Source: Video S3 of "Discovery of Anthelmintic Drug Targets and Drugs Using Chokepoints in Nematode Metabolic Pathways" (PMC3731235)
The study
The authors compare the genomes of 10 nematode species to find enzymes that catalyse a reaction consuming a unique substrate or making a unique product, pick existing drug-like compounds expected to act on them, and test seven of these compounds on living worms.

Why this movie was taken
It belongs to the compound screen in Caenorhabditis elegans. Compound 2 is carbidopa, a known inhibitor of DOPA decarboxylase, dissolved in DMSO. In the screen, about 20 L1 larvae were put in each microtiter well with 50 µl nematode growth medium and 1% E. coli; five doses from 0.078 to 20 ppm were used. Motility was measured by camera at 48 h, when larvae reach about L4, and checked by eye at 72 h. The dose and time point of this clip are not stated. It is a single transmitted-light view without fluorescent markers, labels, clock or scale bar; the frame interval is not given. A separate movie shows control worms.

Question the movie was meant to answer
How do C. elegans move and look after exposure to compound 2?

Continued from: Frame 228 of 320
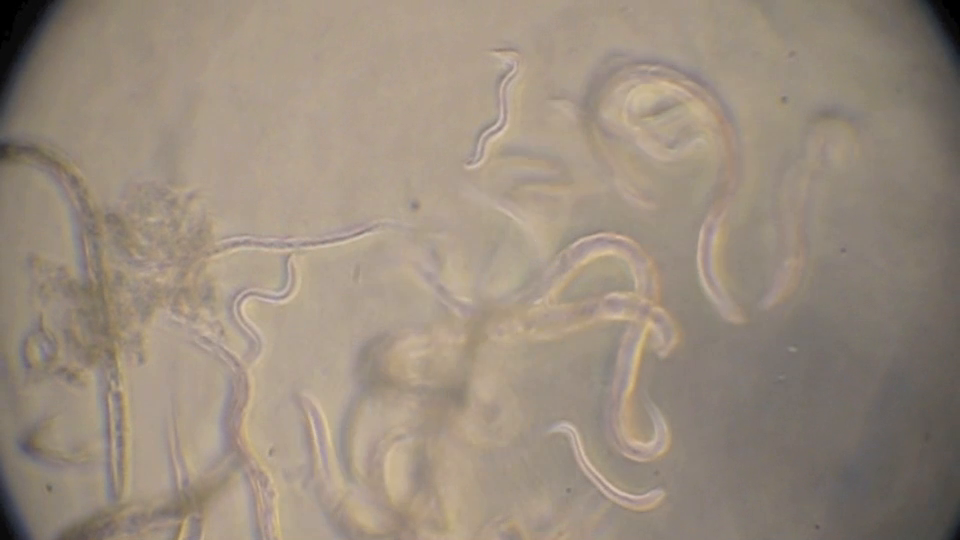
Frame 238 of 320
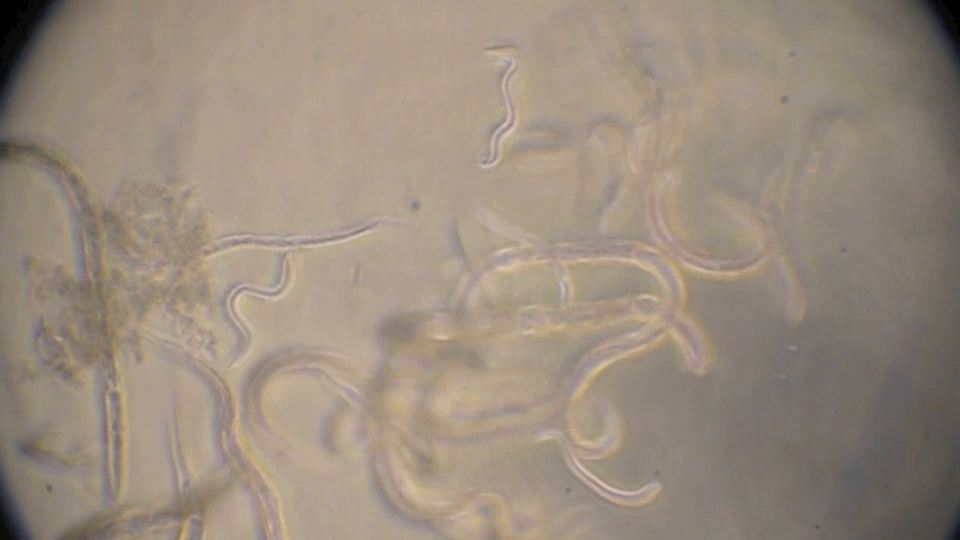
The looping worm is now bending several regions of its body at once in different directions, so its motor circuit still sets curvature segment by segment. Its inverted U broadens as the upper limb flattens and its hidden end appears, curving down over the tangle. Meanwhile the lower limb swings inward and its J-shaped tip tightens into a hook. A blurred body runs up to that limb and overlaps it, so whether the loop and the coiling body are one worm stays open.

The thick worm's head straightens from its downward hook and its probable terminal bulb moves forward. This could be its own head and neck muscle, though the shifting loop around it might also pull it along.

The upper-right worm's ring breaks up into blurred arcs while a broad U forms below, so that coil also relaxed. By the lower tangle, a body end sweeps down and later shows as a high arch, probably a reversed bend. The upper small larva's lower end swings partly back, fitting either a passing push or weak bending. The slender worm below largely keeps its curve.

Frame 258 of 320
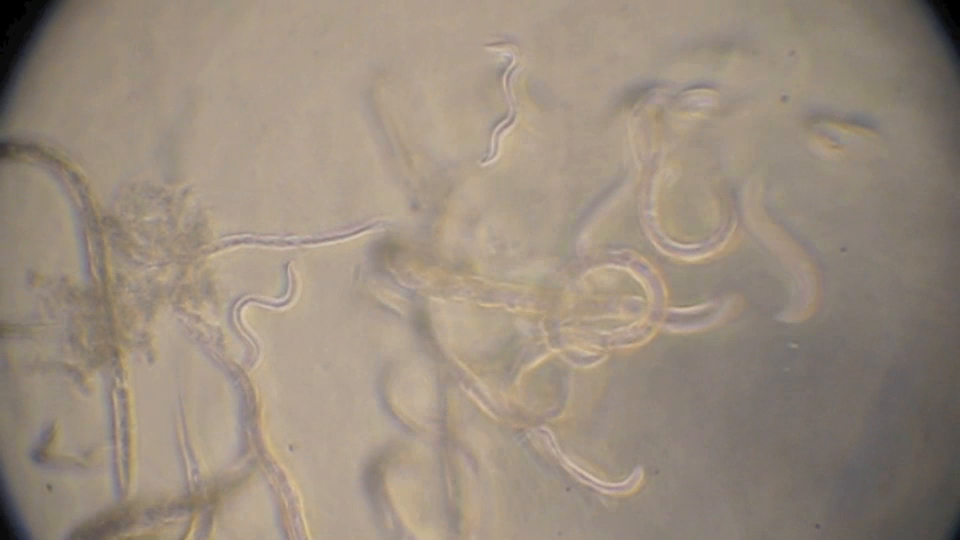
The bundle around the thick worm's trunk springs back up within about three frames, largely undoing its earlier collapse. Its rear part blurs, leaves its plane of focus and reappears against the tip of the slender worm from the clump, so the trunk now slopes down toward the head. A long body sweeps away from the lower tangle at the same moment, so a neighbour pulling or releasing the bundle is as plausible as the thick worm's own muscle.

The looping worm keeps bending through this, tightening its inverted U into a ring around the thick worm's head. Its hidden end sweeps under, crosses the lower limb and pokes out below it, while that limb's hooked tip folds into a second, smaller loop. The ring shrinks steadily, as sustained one-sided muscle drive would produce, and this close-and-open cycle shows again that the motor circuit can recover and re-contract.

The upper-right worm coils to a ring and reopens into a deep U within the same interval, on its own timing. An out-of-focus worm beyond it bends from nearly straight to a shallow S. A granular body comes to lie against the near end of the slender worm below, and overlap makes the two look joined; that worm's blunt tip turns further up. The larva by the clump shifts along with adjacent bodies, without a clear new bend.

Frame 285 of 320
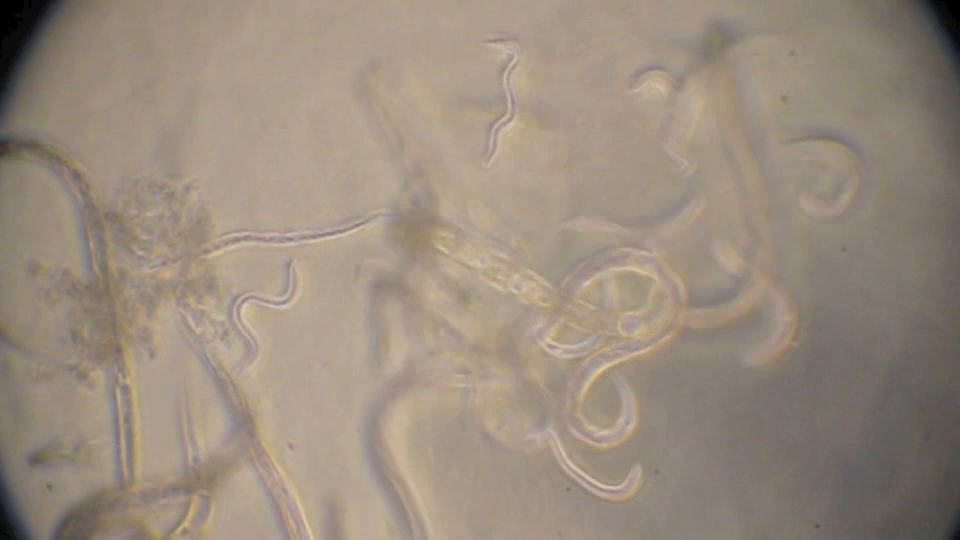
The looping worm now holds two opposite bends at once, so dorsal and ventral muscle are probably shortened in different regions of one body, the basic pattern of an undulating nematode. Its ring around the thick worm's head persists and widens late, while the lower limb passes through a blurred loop and re-forms as a clear curl turning the other way.

The upper-right worm's deep U opens quickly into a long arch, which then narrows to an inverted V and breaks into separate limbs as bodies overlap. Beyond it, an out-of-focus body curls into a spiral. In the lower tangle, a large worm sweeps through and ends in a broad bend.

The granular body beside the slender worm disappears while that worm stays, showing its own hooked near end, so it is probably a separate animal. It is not rigid: its blunt tip, once nearly level, is now clearly turned up. So slow a change fits weak muscle activity, a slow roll or a push from neighbours. The thick trunk tilts further, perhaps pushed. Both small larvae barely change, so activity remains uneven.

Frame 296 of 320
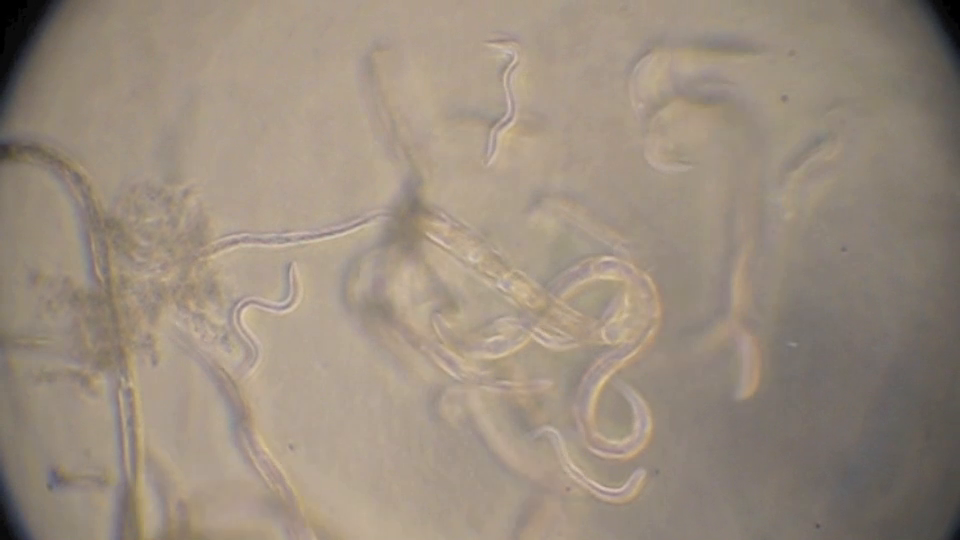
The looping worm is letting its ring go while keeping the opposite curl in its lower limb, so curvature is again being released in one body region and held in another. The ring widens into an open arch, and its small hooked end flattens where it passes under the thick worm.

The upper-right animal's lower hook closes briefly, then swings open and extends downward, while a body at its upper end curls over. The out-of-focus spiral beyond it also uncoils into a nearly straight body, so that coil was no locked contraction either. In the lower tangle, the large bent worm swings across and largely clears.

The thick worm's probable terminal bulb draws back slightly, and the head beyond it turns upward inside the arch and passes beneath its far edge, by its own muscle or as the ring loosens. A faint end beyond that edge is therefore more likely this head, or an out-of-focus neighbour, than the looping worm. Both small larvae and the slender worm below keep their postures.

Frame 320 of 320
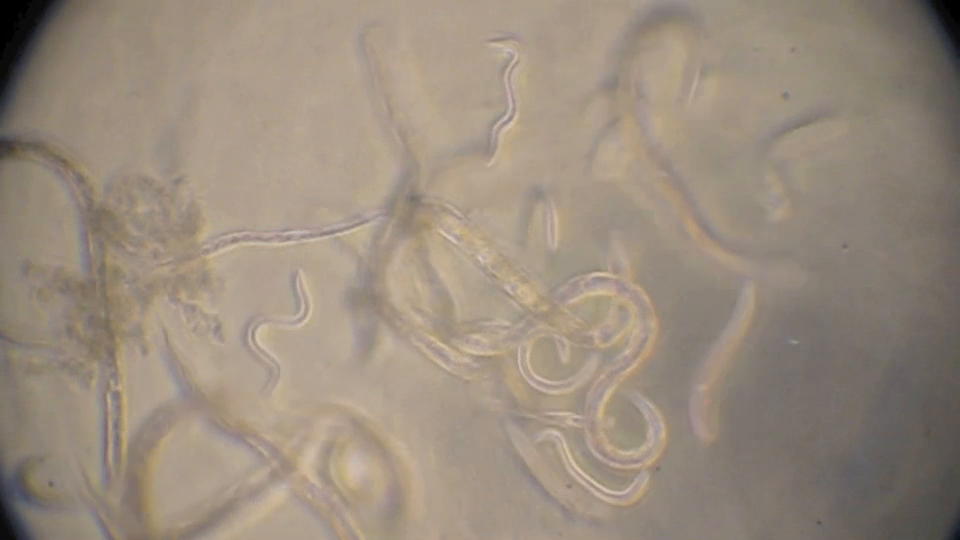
The treated worms end the clip still forming and reversing deep bends, so no group-wide paralysis appears. The upper-right animal goes from a nearly straight limb through a shallow S to a high arch, then back to an S under a new U. Its lower portion curls and straightens repeatedly, though part of it may belong to a second worm. The looping worm keeps its opposed bends while its lower curl closes into a ring. A tapered end, probably its own, curls beneath the thick worm's head. Large worms sweep into the lower tangle and form crossing arches.

The larva by the clump is briefly obscured as a blurred body crosses it, then reappears shifted and slightly rotated with its S nearly intact, which favours a passive push over swimming. The upper larva, the slender worm below and the thick trunk barely change.

Motor neurons and muscle therefore still work in many worms, compatible with amines modulating rather than powering movement. Whether carbidopa caused the coiling, slowing or stillness needs the control, dose and timing.

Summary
Each *C. elegans* bends when motor neurons excite muscle on one side while the opposite side relaxes; internal pressure and cuticle help restore shape. Dopamine and serotonin, whose synthesis carbidopa should reduce, mainly modulate this circuit. Treated worms were bending by frame 12 and reversing bends by frame 41. The thick worm moved its head by frame 81 while its trunk stayed arched. The arch collapsed abruptly (frames 223–226) and the bundle sprang back (frames 242–244), both possibly caused by neighbours. The worm below it coiled and reopened repeatedly between frames 115 and 194. A looping worm, possibly the same animal, closed and opened its loop (frames 186–207), then held opposite bends in different body regions (frames 280–320). The upper-right worms bent and released until the end. Sustained travel was never clear. The larva by the clump kept its S. The upper larva was straightened and re-bent until about frame 133, often in contact with neighbours, then hardly changed. The slender worm slowly turned up its blunt tip between about frames 140 and 290.

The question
The movie answers this largely. After compound 2, many worms remain intact and mobile, making deep, irregular bends, coils and reversals, often in place and tangled with neighbours. Frames 41, 149–167, 186–207 and 280–320 show this best. A minority are nearly still: the larva by the clump and, later, the upper larva; the slender worm changes only slowly and the thick trunk is quiet for long periods. Complete paralysis of the group is therefore excluded.

The paper's control movie also contains mixed sizes, closed coils, worms bending near a clump and a loop held for over 100 frames, so none of these is special to carbidopa. Controls do change shape faster per frame: about 26% of the worm-textured area changed between successive frames, against 14% here and 1.5% with compound 1. If the clips share a frame rate, this suggests partial slowing here. Crowding, focus and worm size differ, frame intervals are not given, and each condition is one field, so the slowing is tentative and cannot be tied to carbidopa without dose, exposure time and DMSO vehicle.

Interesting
1. The upper larva and slender worm each carry a thin, pointed tag at one end (frames 81, 238, 320). It could be loose cuticle from an incomplete moult, or the bodies could be dead or shed skins; adhering debris is equally possible. The slender worm's slow tip curl could be weak life or passive movement. Confidence is low. High-magnification imaging, touch tests, a cuticle-collagen reporter and moult timing against vehicle would help.

2. The thick worm moves its head while its trunk rests (frames 81–207). This could reflect separate head and ventral-cord control, a quiescent state or entanglement; the later collapse and rebound with its neighbours favour entanglement contributing. I am fairly sure of the difference, unsure of the cause. Isolate such worms, then combine curvature tracking with calcium imaging of head and body-wall muscle.

3. Treated worms coil deeply and reopen (frames 115–207, 243–296), and so do controls, but treated shapes change less per frame. In other work, dopamine helps worms choose the crawling pattern and swimming is fast and C-shaped (PMC3969370), so altered gait choice is one guess; crowding is another. Compare single worms on vehicle and carbidopa at a known frame rate, with dopamine or serotonin rescue and *bas-1* and *cat-2* mutants.

